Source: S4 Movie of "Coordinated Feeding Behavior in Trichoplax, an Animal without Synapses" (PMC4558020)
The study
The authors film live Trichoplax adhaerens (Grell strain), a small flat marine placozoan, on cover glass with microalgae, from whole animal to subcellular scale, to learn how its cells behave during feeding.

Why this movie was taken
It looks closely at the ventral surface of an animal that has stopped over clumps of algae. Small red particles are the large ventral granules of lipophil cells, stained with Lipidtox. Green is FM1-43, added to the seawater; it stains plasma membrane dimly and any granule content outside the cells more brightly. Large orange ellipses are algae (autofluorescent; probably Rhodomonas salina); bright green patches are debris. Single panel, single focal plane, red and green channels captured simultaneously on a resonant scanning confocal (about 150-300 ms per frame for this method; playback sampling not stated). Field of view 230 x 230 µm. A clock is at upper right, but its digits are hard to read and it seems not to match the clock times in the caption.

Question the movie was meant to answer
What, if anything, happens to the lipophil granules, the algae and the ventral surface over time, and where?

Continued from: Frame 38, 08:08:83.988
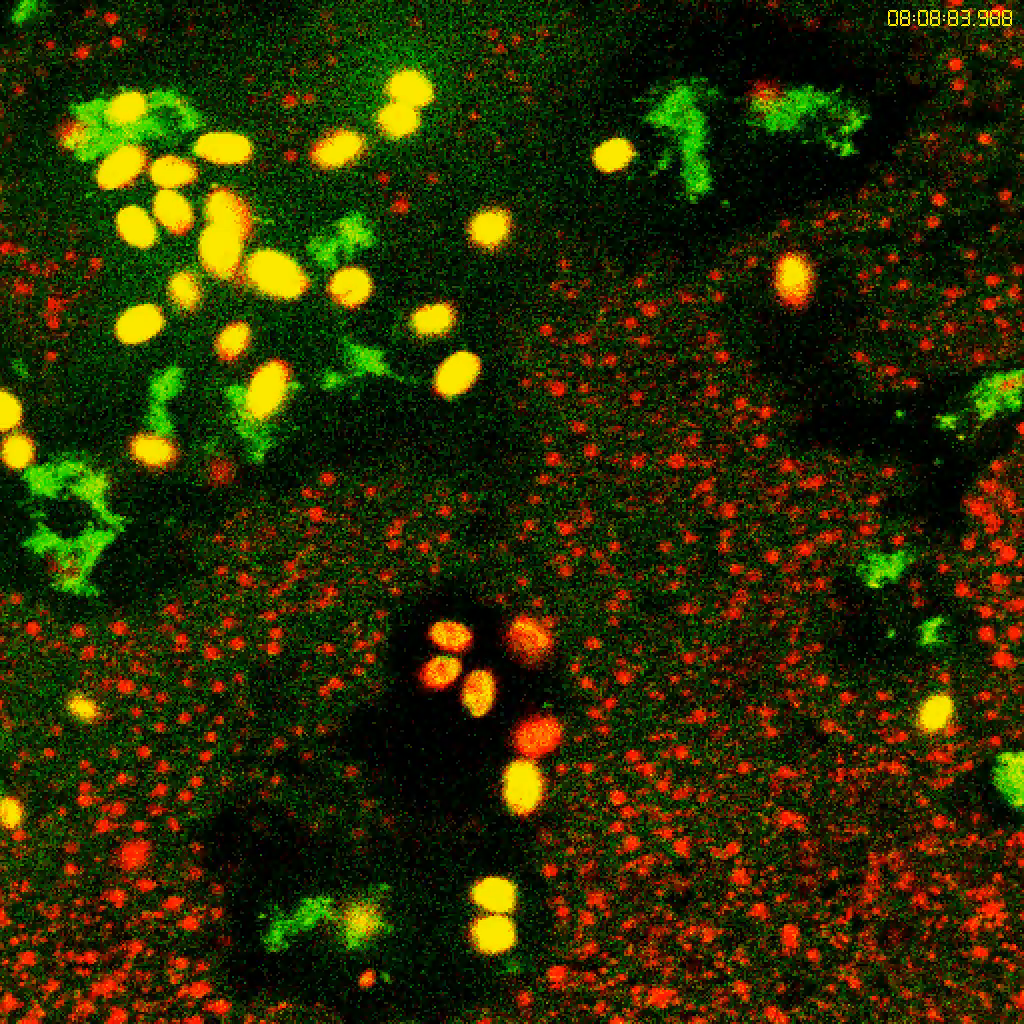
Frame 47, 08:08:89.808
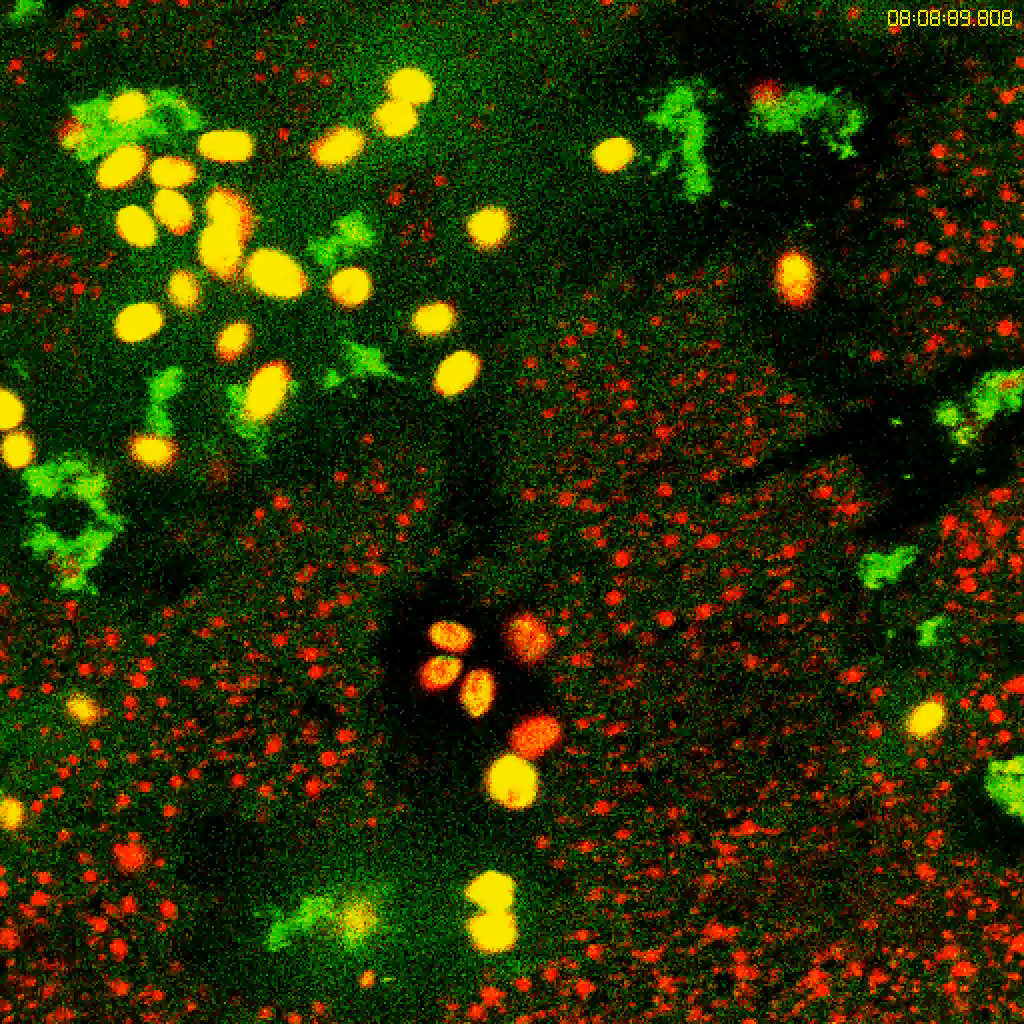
The animal keeps working its ventral epithelium over the lysed food, with neighbouring regions moving in opposite directions. Lipophil granules and dim membrane signal filled the left part of the lower pocket, so epithelium that was lifting there has come down, leaving a smaller space around the central algae. Meanwhile, the right pocket sent a narrow, granule-free cleft into the epithelium, and a similar gap opened above the central algae. Folding or sliding of the tissue would produce both. At lower right, granules became sparser, dimmer and more streaked, probably because the tissue tilted out of this plane and slid during scanning.

The lysed algae in the lower pocket have begun to swell. The FM1-43-filled cell below the central group changed from an oval to a nearly round body, its profile growing by about a third, and the lower pair also enlarged. The unfilled central algae kept their size, so a general focus change is a poor explanation; water entering through damaged membranes, or softening of the cell covering, is likelier.

An FM1-43 haze grew around these swelling cells and the nearby debris, and more faintly beside the lone alga at right. It could be algal contents or secretion held in the pocket, or membrane coming into plane; I see no discrete release.

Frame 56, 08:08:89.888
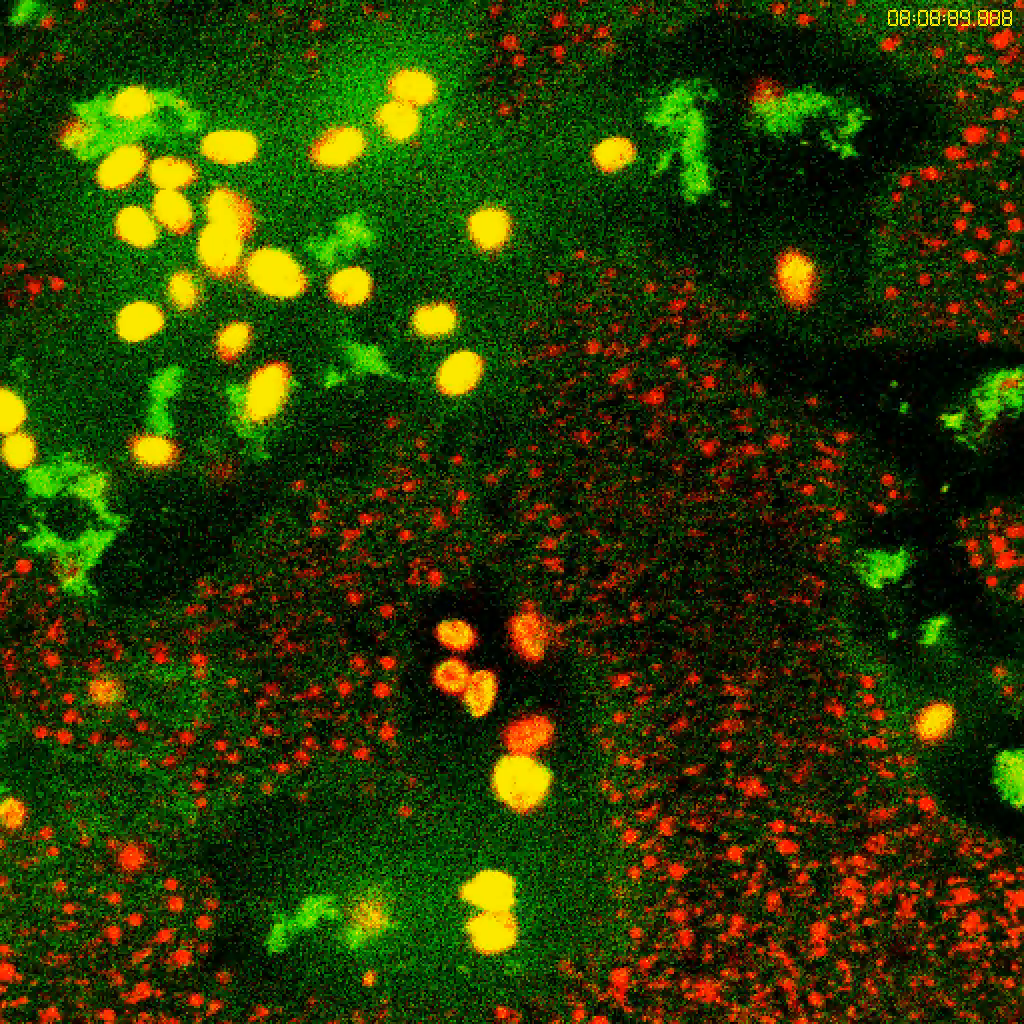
The animal is still rippling its ventral epithelium over stationary food. The cleft above the central algae gradually filled with lipophil granules as the tissue there came down. On the right, the side cleft widened and the pocket extended down toward the lone alga, while the epithelial edge drew back and granules grew denser and sharper farther below. Neighbouring regions are therefore still moving in opposite directions, as in churning, although the movie does not show which cells drive it.

FM1-43 haze strengthened steadily around the upper left algae and the lower algal pair, and formed a band along the nearby epithelial edges. Around the upper left patch, granules left the plane as the haze grew, which weakens simply descending epithelium as an explanation. Cilia and apical membrane lying below the granules could occupy the plane, or granule and algal contents could have dispersed in the pocket; I see no discrete flash that would favour a second round of release.

The lysed cell below the central group and the lower pair kept swelling, while the unfilled central algae kept their size. The blurred central alga regained its outline, supporting tilt or defocus over damage in that cell.

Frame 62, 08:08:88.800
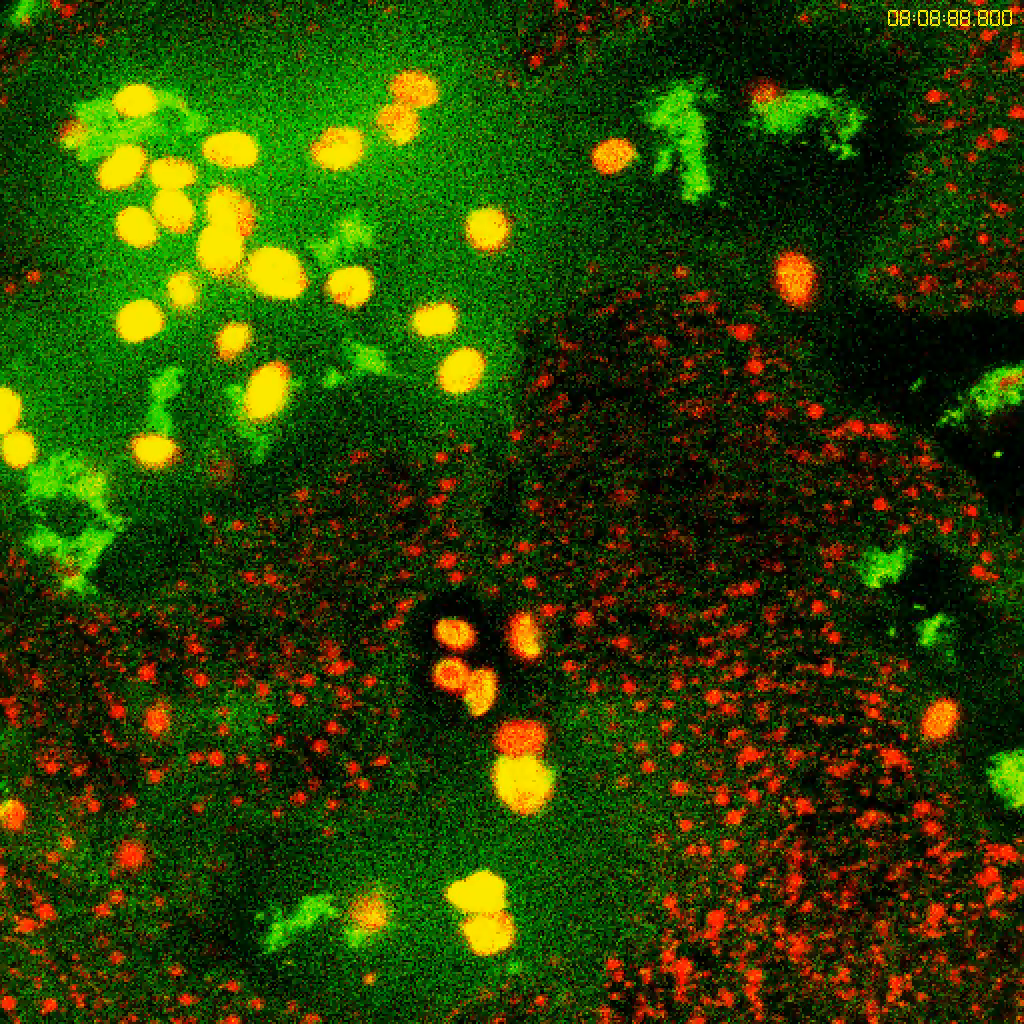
The animal is sliding and folding its ventral epithelium over stationary food. A granule-bearing sheet advanced across the middle of the right pocket, splitting it around the debris, while the granule-rich area at lower right receded from the lower algal pair. Algae and debris nearby barely moved, so the tissue itself is moving, as in the churning described for feeding animals.

FM1-43 haze rose gradually and spread through the upper left patch, ending abruptly against the central granule field. From the lower pair it also advanced into the granule area, where some sharp granules persist within it. The haze therefore does not require local granule loss. Ciliated apical membrane entering the plane could produce it, and so could granule or algal contents held beneath the epithelium; I see no granule-sized flash.

Several lysed algae, including the uppermost pair, the upper right cell and the lone cell at right, lost FM1-43-channel signal while keeping their size and Lipidtox-channel signal. They had filled with dye earlier, so this does not show that their membranes were intact. Breakdown or extraction of the dye-binding material is possible, as is a focus change, since the Lipidtox channel is partly saturated in algae. Other lysed algae stayed filled.

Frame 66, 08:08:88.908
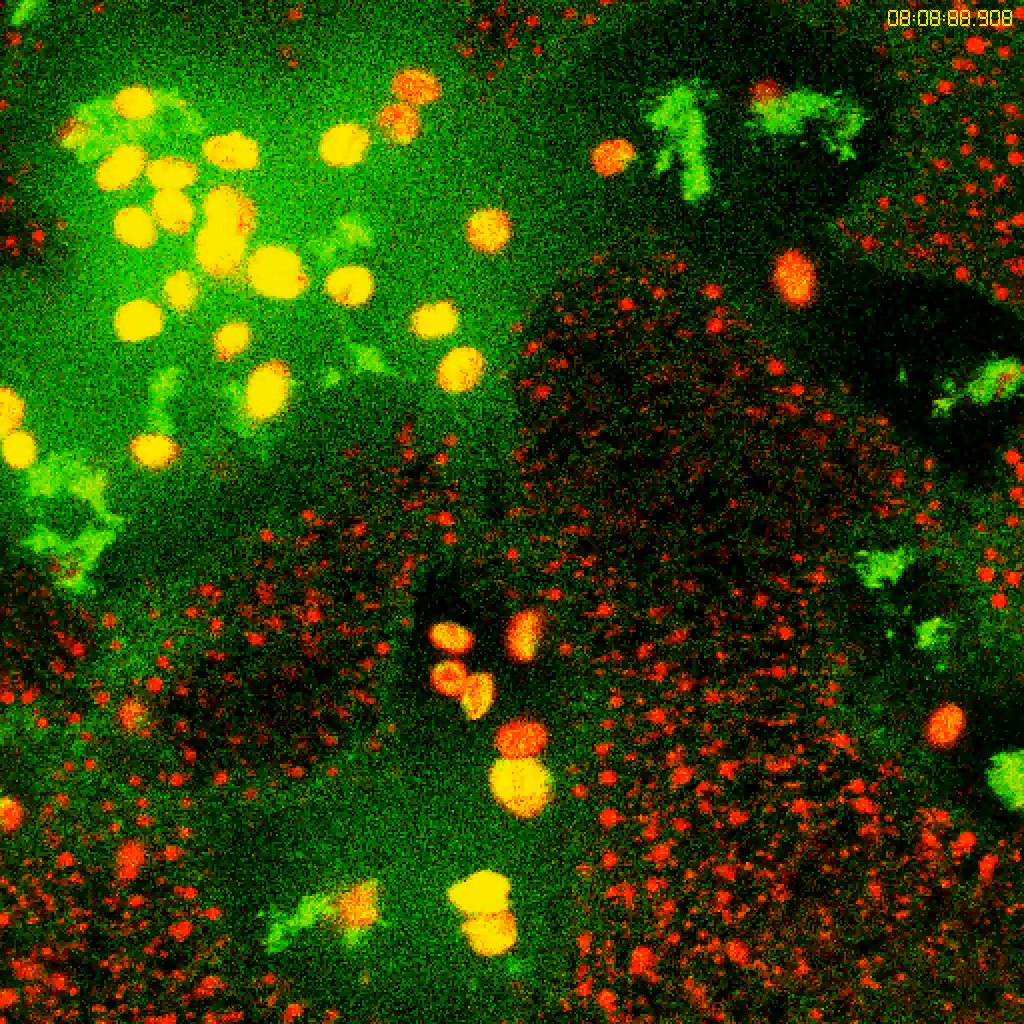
The animal is sliding its ventral epithelium back over the food it had just uncovered. The lower right granule field, which receded in the last interval, reversed and advanced steadily toward the lower algal pair. Neighbouring lipophil granules largely kept their arrangement as they moved, so this is tissue carrying its granules along. Such a back-and-forth sweep fits churning and could mix digestive products beneath the animal, though mixing is not shown here. At the right pocket, the sheet above the debris drew back and the space opened upward, while granules and dim membrane signal entered below it.

The FM1-43 haze at upper left brightened slowly and held its place over the lysed algae. A fainter haze patch in the lower left epithelium instead shifted sideways among the granules, as membrane belonging to moving tissue would, though neighbouring regions rising and falling could look similar. The upper left haze could still include granule or algal contents; I see no discrete granule flash.

The lysed algae shifted only slightly. The uppermost pair, the upper right cell and the lone cell at right lost still more FM1-43 signal without shrinking, while others stayed filled, so lysed cells differ in how they change. The central group remains weakly stained and unswollen.

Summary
Trichoplax digests algae outside its body, beneath a ciliated ventral epithelium whose lipophil cells hold granules near the surface. The clock is ambiguous, so labels give only order.

At the start (first 08:08:08.888), granules were widespread and clumped algae lay in seawater pockets. A rapid sequence followed. FM1-43 brightened on debris and in small specks first at the right, then in the lower pocket, then at the upper right and the left end of the long clump (08:08:00.888), then at upper left (08:08:00.880). Clumps scattered as this happened. Algae filled with FM1-43, from none at first to about thirty strongly stained objects by 08:08:08.880 (frame 11), which is best read as lysis. A central group of four stayed weakly stained throughout.

The epithelium lifted, and the pockets enlarged and joined (08:08:00.880 to 08:08:09.888). Later it descended in places and began rippling and sliding over largely stationary food, with granules returning where it came down. From about 08:08:83.988, FM1-43 haze built up around lysed algae at upper left and in the lower pocket. Some lysed algae there swelled; others, at the upper patches and right, lost FM1-43 signal late.

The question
The movie largely answers this. Algae were rearranged and most were probably lysed early, in patches, close to where FM1-43-bright material appeared. Other work on this species reports that only some lipophils near algae release a granule (PMC6737977), that lysis often follows within 2 s, and that lysed algae stain strongly with FM1-43 (PMC11452194). Neighbouring unstained algae in the same plane, steady outlines, and unchanged debris in patches not yet affected argue against focus as the cause. I could not match a speck to a particular vanished granule, so secretion is inferred from the specks and debris, and the movie does not itself prove that secretion caused lysis. Most granules that disappeared did so because the epithelium lifted, since granules later returned; they persisted across the rest of the epithelium. Compare the first frame with 08:08:00.880, frame 11 and 08:08:88.908.

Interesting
1. The response reached separate food patches one after another and spared the central four algae, a few micrometres from lysed cells. Release might need local contact with algae, or the lytic material might act over a very short range. I am confident of the order and the sparing, but not the reason. Faster imaging of granules with a calcium reporter and an independent viability dye would test it.

2. Late haze gathers around lysed algae at upper left and in the lower pocket but largely spares the right pocket. In the lower pocket a lysed cell nearly doubled its profile area between 08:08:83.988 and 08:08:88.800, while unstained algae kept their size. A raised epithelium might retain secretion or algal products as a temporary stomach; cilia and apical membrane entering the plane could also give haze. Confidence is moderate for swelling and low for the source of the haze. Z-stacks with a membrane-impermeant fluid tracer and an enzyme-activity reporter would distinguish these.

3. Neighbouring epithelial regions rise, fall and slide out of step after the lysis. This resembles the churning that follows lysis in feeding animals (PMC11452194) and might mix digestive fluid or press membrane against food. I am confident of the uneven movement, but the movie does not report which cells drive it. Calcium imaging with 3D tracking, with and without contractility or ciliary inhibitors, would test it.

